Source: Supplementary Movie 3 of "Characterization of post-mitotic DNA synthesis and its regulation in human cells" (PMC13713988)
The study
The authors examine DNA synthesis that takes place in G1, after cell division, in human cancer cells. To deplete proteins by siRNA in G1 only, they hold cultured cells with palbociclib, a CDK4/6 inhibitor used to arrest cells in G1, and add colcemid, a mitotic inhibitor meant to deal with cells that escape that arrest.

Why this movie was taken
It is a control for the drug scheme. U-2 OS human osteosarcoma cells expressing H2B-GFP (a histone tag that labels chromatin, shown in grey) were kept in 1 µM palbociclib for 72 h, with 0.1 µg/ml colcemid added for the last 48 h, and filmed during the final 24 h or so. Companion movies show untreated cells and palbociclib alone. Single panel, widefield, 20x air objective, one frame every 15 min; the printed clock runs from 00:00:00 to 24:30:00 (h:min:s) and starts with imaging, not with drug addition. Scale bar 20 µm.

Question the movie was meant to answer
What do the nuclei do over this period in both drugs, and do any cells enter or complete mitosis?

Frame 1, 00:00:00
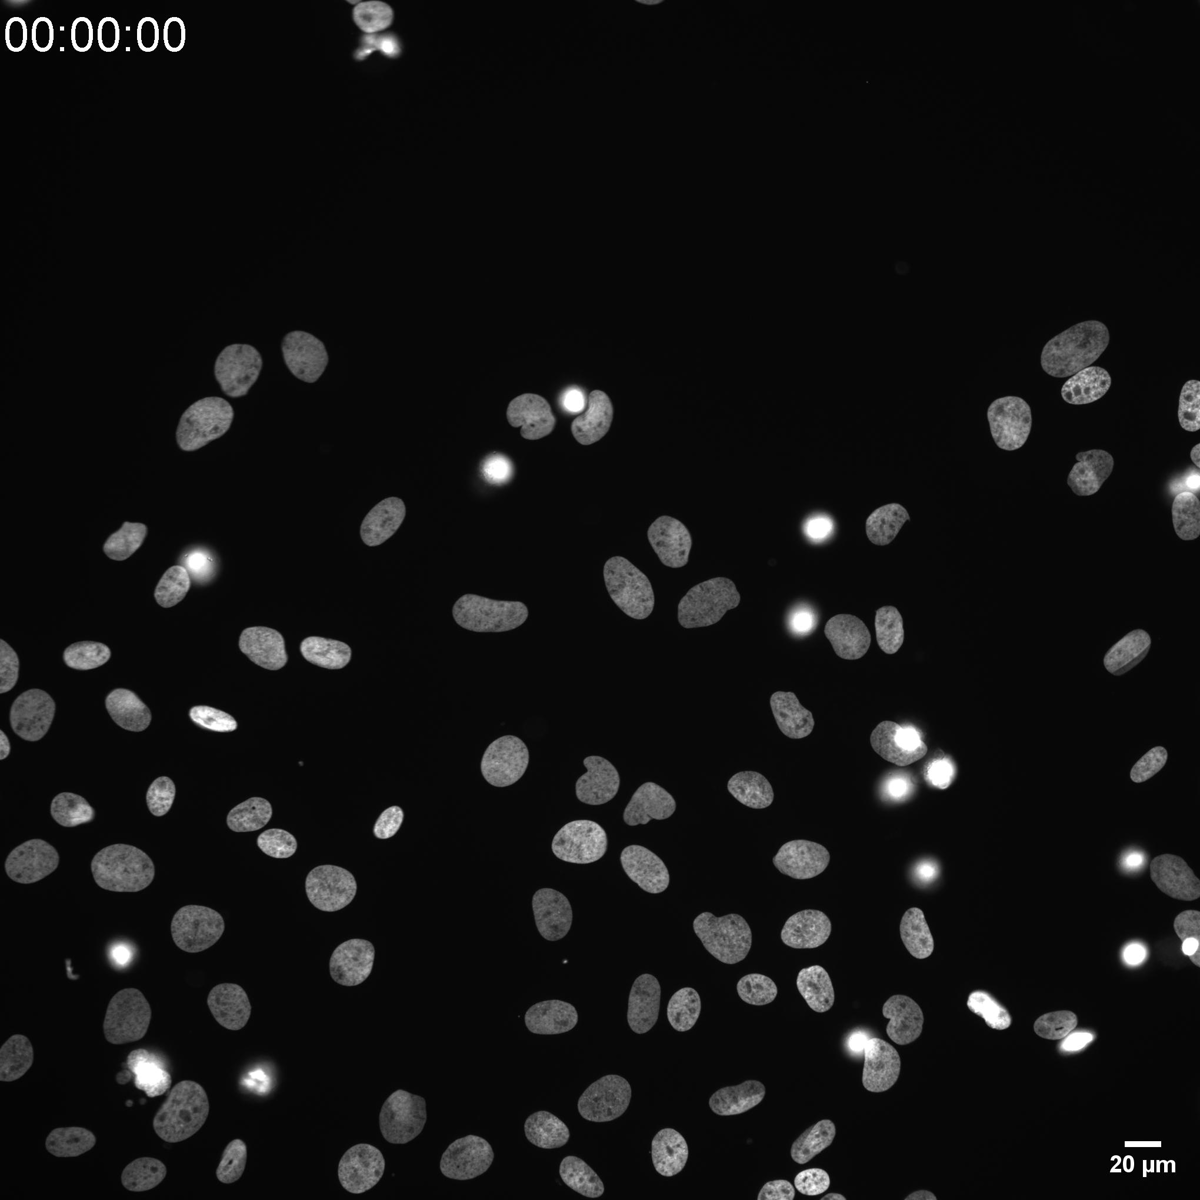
These U-2 OS cells are mostly sitting in interphase, as expected of a G1 block. CDK4/6 with cyclin D normally phosphorylates Rb, releasing E2F to switch on S-phase genes; palbociclib keeps Rb active, so cells stay in G1 while continuing to live and grow. Any cell that escapes and reaches mitosis meets colcemid, which stops tubulin from building a spindle. The spindle checkpoint should then hold it rounded, with condensed chromosomes, until it dies or slips back to interphase undivided. At clock zero the cells have had about 48 h of palbociclib and 24 h of colcemid, so the film tests whether the block is still tight.

H2B-GFP shows decondensed, finely textured chromatin with dark gaps, probably nucleoli, inside smooth oval nuclei. H2B alone cannot distinguish G1 from G2. Some nuclei are notched or lobed, possibly because colcemid has removed the microtubules that help shape them, though cancer nuclei vary anyway.

A minority of cells hold compact, very bright chromatin. One cluster ringed by small fragments looks apoptotic; the round, blurred ones lie out of focus, probably in rounded or detached cells, and could be dead or arrested in mitosis. Only their behaviour over time can separate these.

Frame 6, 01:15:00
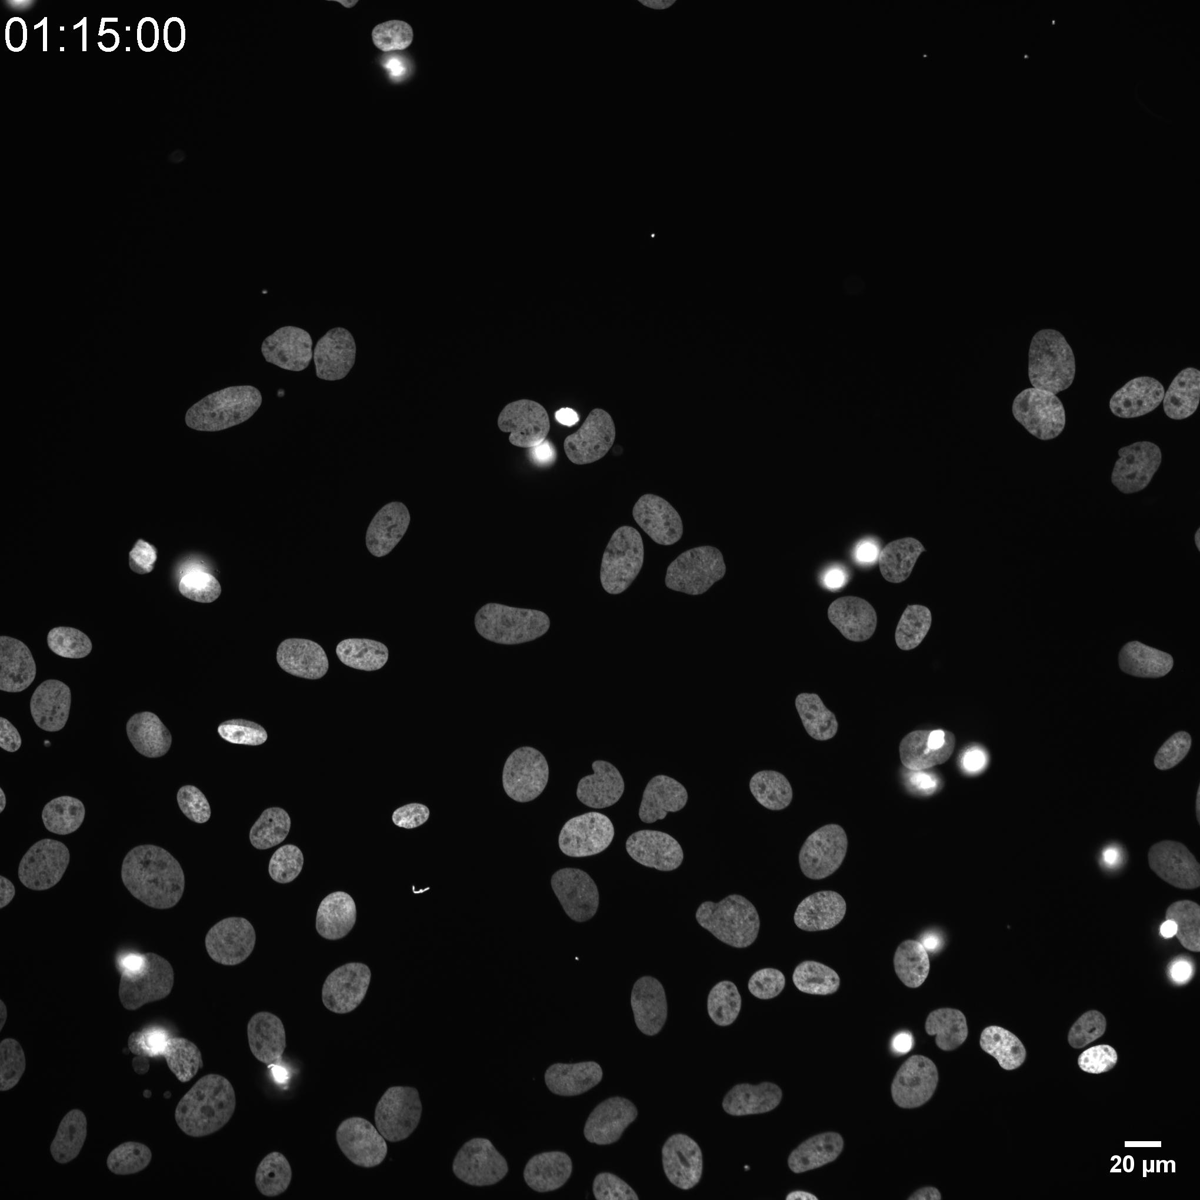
The attached cells remain in interphase while crawling and reshaping: over 75 minutes their nuclei shift and turn, keep decondensed H2B-GFP texture, and none forms separating chromosome sets. The palbociclib block is holding for most of them. Movement continues despite colcemid, as expected if actin and myosin supply the force.

Two neighbouring cells near the lower right edge go from narrow, very bright nuclei to broader, dimmer, textured ones, mostly within the first half hour. They probably re-spread after contracting, so the nuclei flatten and put less chromatin in the light path; decondensation after mitosis is an alternative, but no division was seen. At the left, another cell does the reverse, its nucleus shrinking and brightening step by step, which could be early death, contraction or, less likely, mitotic entry.

The compact bright bodies wander, some coming to lie against living nuclei, and none divides. This would fit dead cells carried by neighbours, but 75 minutes is too short to exclude mitotic arrest.

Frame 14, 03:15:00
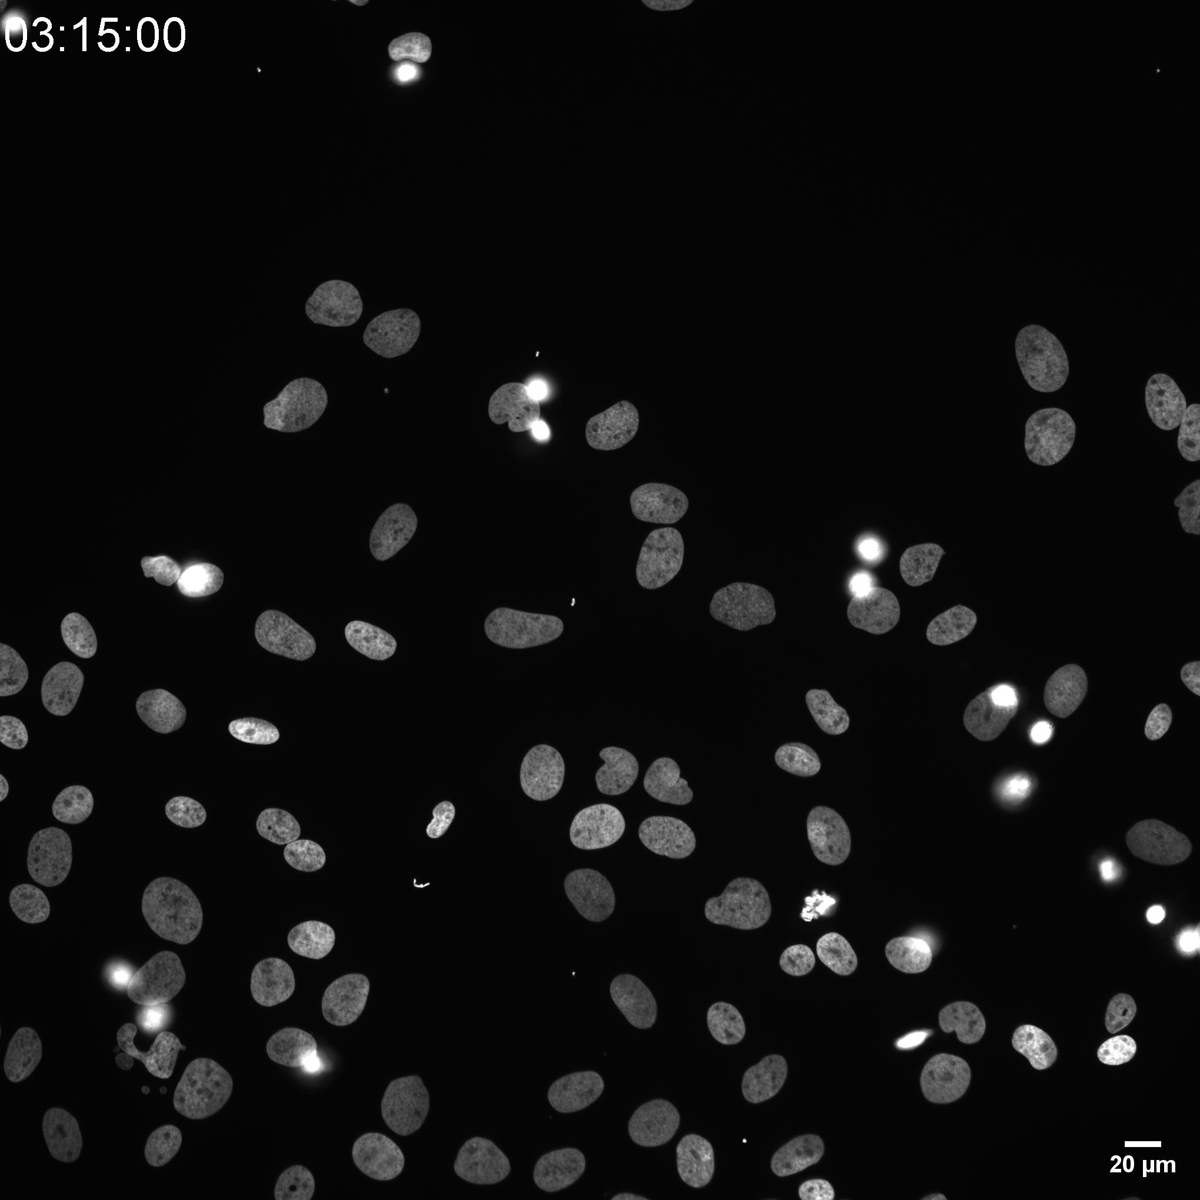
One cell has now escaped the G1 block and entered mitosis. Low in the right half of the field, a nucleus turns steadily more granular over about an hour as its chromatin condenses. At 03:00 it is still a coarsely speckled oval; by 03:15 it is a ragged, very bright clump of separate chromosome masses. The abrupt last step fits prophase ending in nuclear envelope breakdown, rather than the smooth collapse typical of apoptosis. This cell probably passed through S phase despite palbociclib, although an older G2 delay is possible. Colcemid should now deny it a spindle; its fate is the test.

The other attached nuclei stay in interphase. The shrunken left-hand nucleus has spread and dimmed again, so reversible contraction now fits better than death. At lower left, the fragment-ringed cluster I called apoptotic includes a textured, lobed nucleus with small satellites, perhaps a survivor of earlier mitotic slippage, now uncovered as a bright body shifts.

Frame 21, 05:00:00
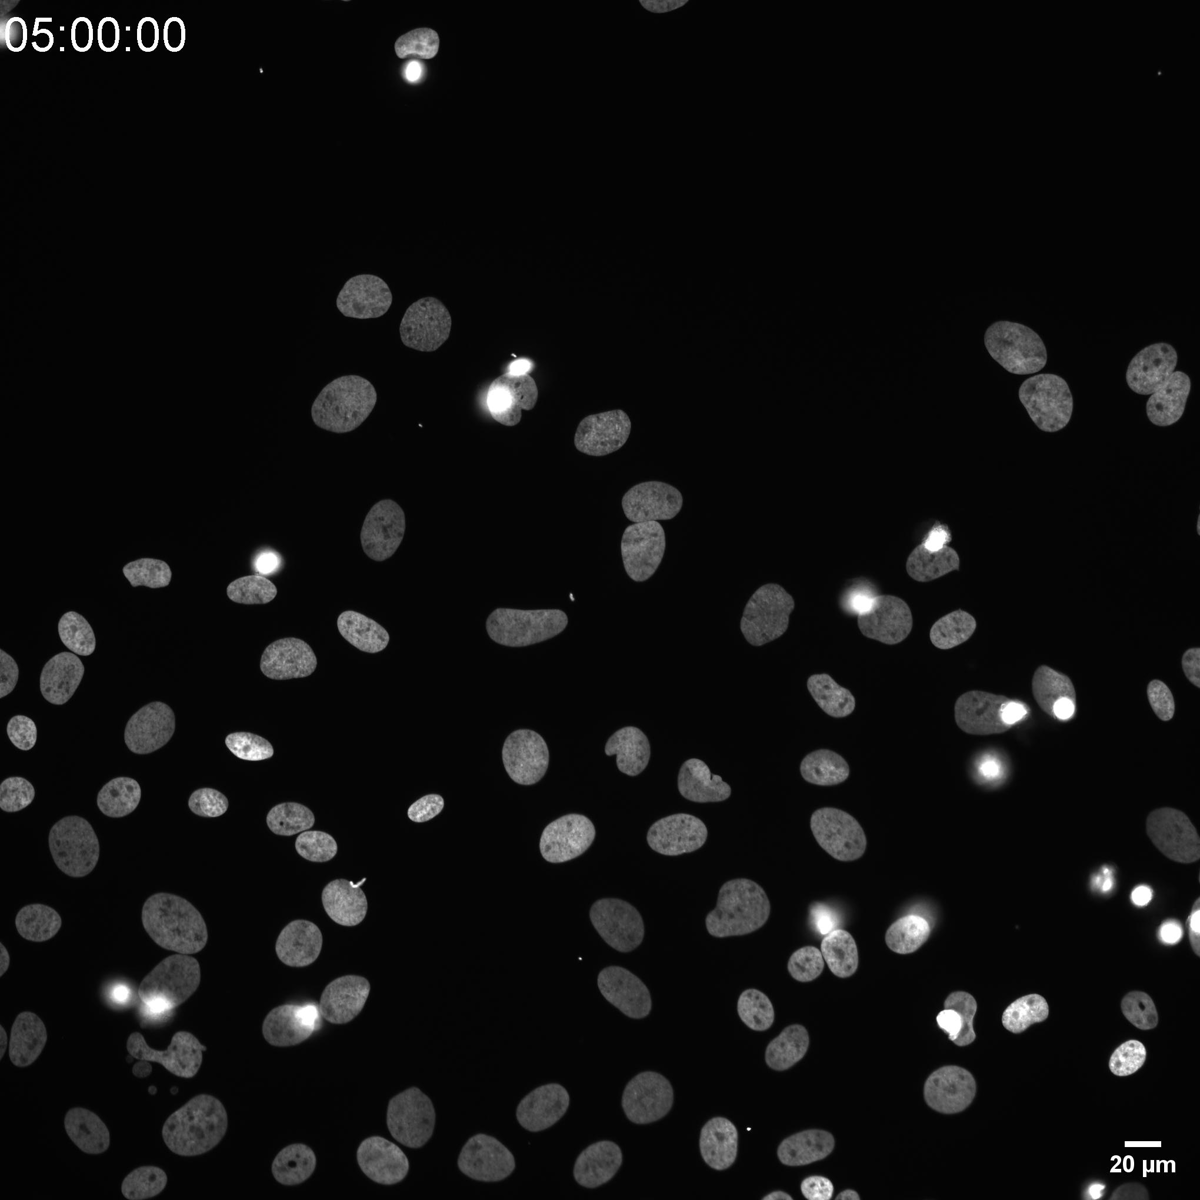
The escaped cell is now stuck in mitosis, as colcemid should leave it. Within 15 minutes of chromosome clumping, its chromatin becomes a compact, blurred bright mass, fitting a cell that rounds up and lifts its chromosomes above the focal plane. It stays condensed beside its two neighbours until 05:00, with no sister sets separating and no nucleus re-forming. Unperturbed cells commonly reach anaphase within about an hour, so 1 h 45 min suggests that unattached kinetochores are keeping the spindle checkpoint on, though the blur hides chromosome arrangement.

No other attached nucleus visibly condenses, so G1 escape remains rare. A nucleus in the upper left loses its ragged end and becomes a smooth oval as it moves, showing that some distortions are reversible.

Several bright bodies reach living nuclei. One elongated body near the lower right compacts against a notched nucleus, which becomes deeply indented; contact pressure or engulfment of a dead cell could explain this. Two others toward the right edge look lumpy at times, so older mitotic arrest or fragmenting chromatin both remain possible.

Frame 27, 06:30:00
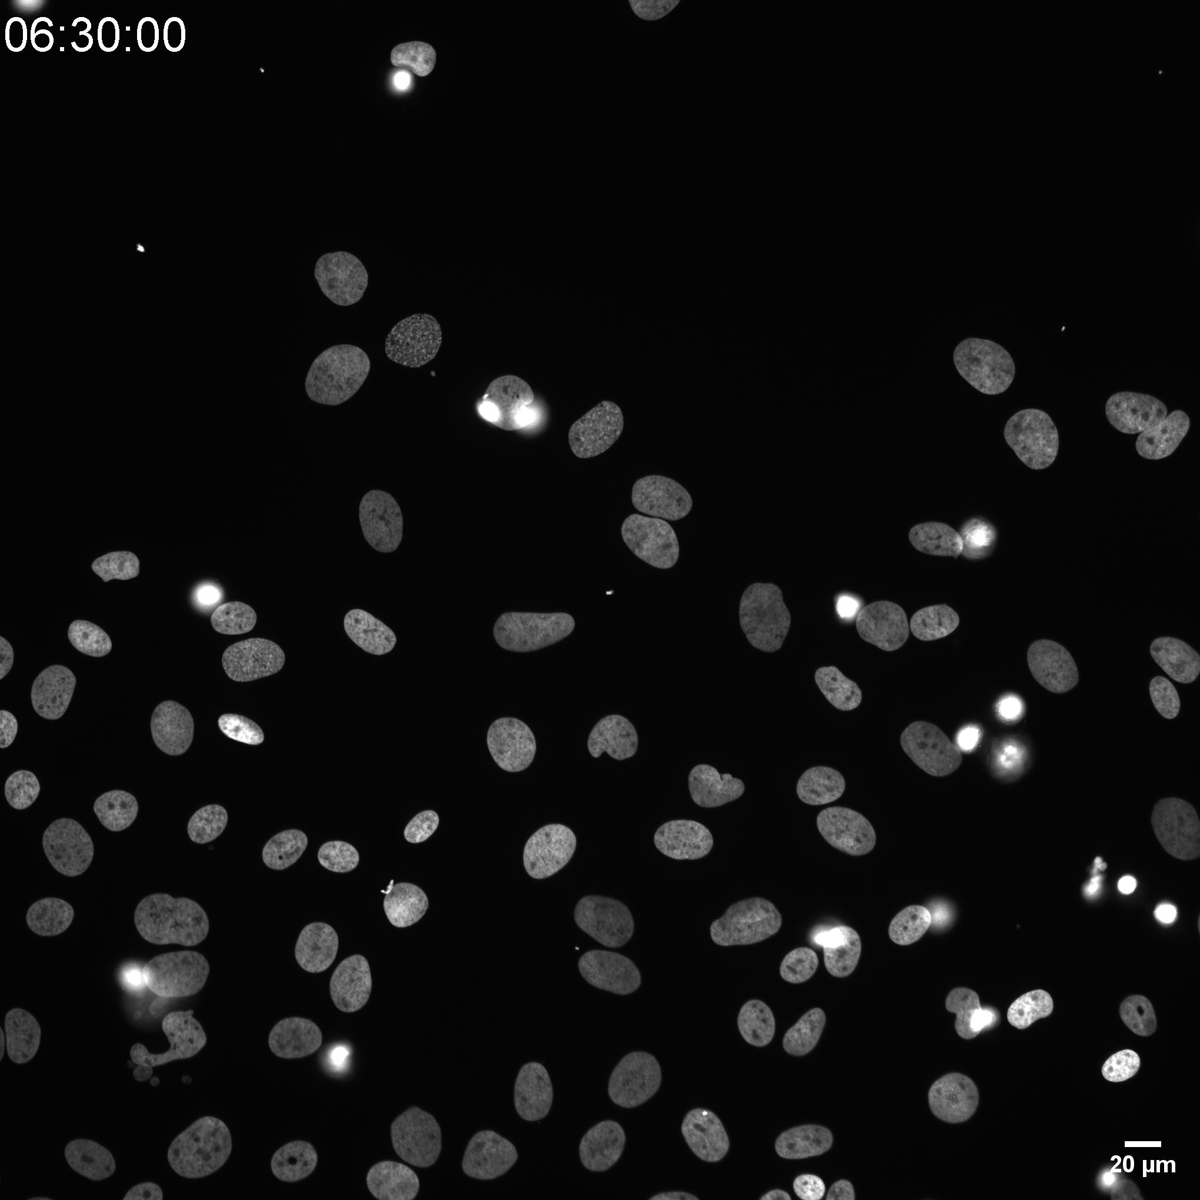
A second cell is probably leaving the G1 block: in the upper-left group, a nucleus with fine, even chromatin at 05:00 is peppered with small bright granules by 06:30, like the first escapee before mitosis. That suggests early prophase, with its envelope still intact. Two other nuclei are more mildly granular, which could be early condensation or just focus, so escape may be less rare than I said.

The first escapee has stayed condensed for about 3 h 15 min. Its chromatin elongates and turns but never splits into two sets or re-forms a nucleus, so the arrest is holding.

Toward the right edge, a bright body slides off a nucleus, which then lies smooth and oval, showing that the body was a separate object over or against it. Nearby, a rounded body resolves into clumps around a darker centre, compatible with arrested chromosomes or dying chromatin. The lumpy cluster at the far right, condensed since the start, draws out into uneven pieces, with part of it briefly far out of focus. A rounded, arrested cell changing shape with its chromosomes in unequal groups would look like this; fragmentation after death remains possible.

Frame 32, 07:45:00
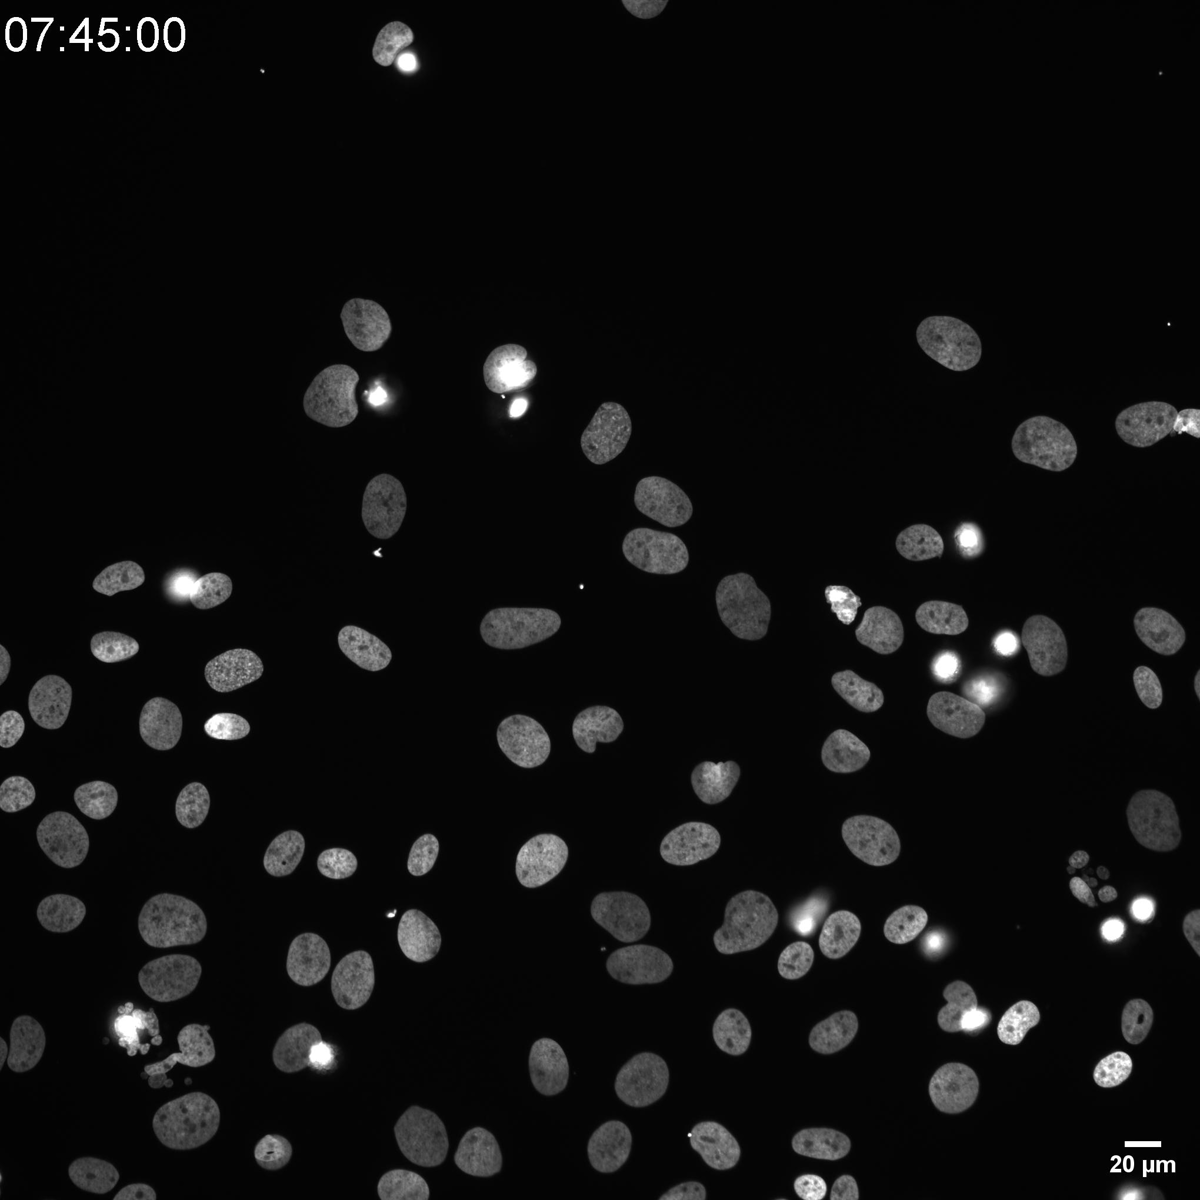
A second cell has now escaped into mitosis: the granular upper-left nucleus becomes a ragged clump by 06:45, and single condensed chromosomes can be picked out at 07:00, confirming that its granules were prophase. By 07:45 its chromatin is a compact mass with a few scattered bits, and a neighbour's nucleus is indented facing it, probably pressed by the rounded cell body. The first escapee remains condensed about 4 h 30 min after entry, without separating. In the left-hand group, one granular nucleus grows steadily coarser between 07:00 and 07:45, so a third cell is probably in prophase.

The far-right cluster now looks like mitotic slippage. Its pieces spread from 06:45 into several smooth, separate bodies that dim and gain interphase-like texture. In known slippage, slow cyclin B loss under an active checkpoint lets scattered chromosomes decondense into many micronuclei without division. The bright body left of the central-right nuclei also loosens into a lumpy, irregular mass, perhaps starting the same exit. Near the lower-left lobed nucleus, a rounded body re-spreads by 07:30 into a ring of small, smooth lobes around a bright core. This also favours slippage, though apoptosis is not excluded.

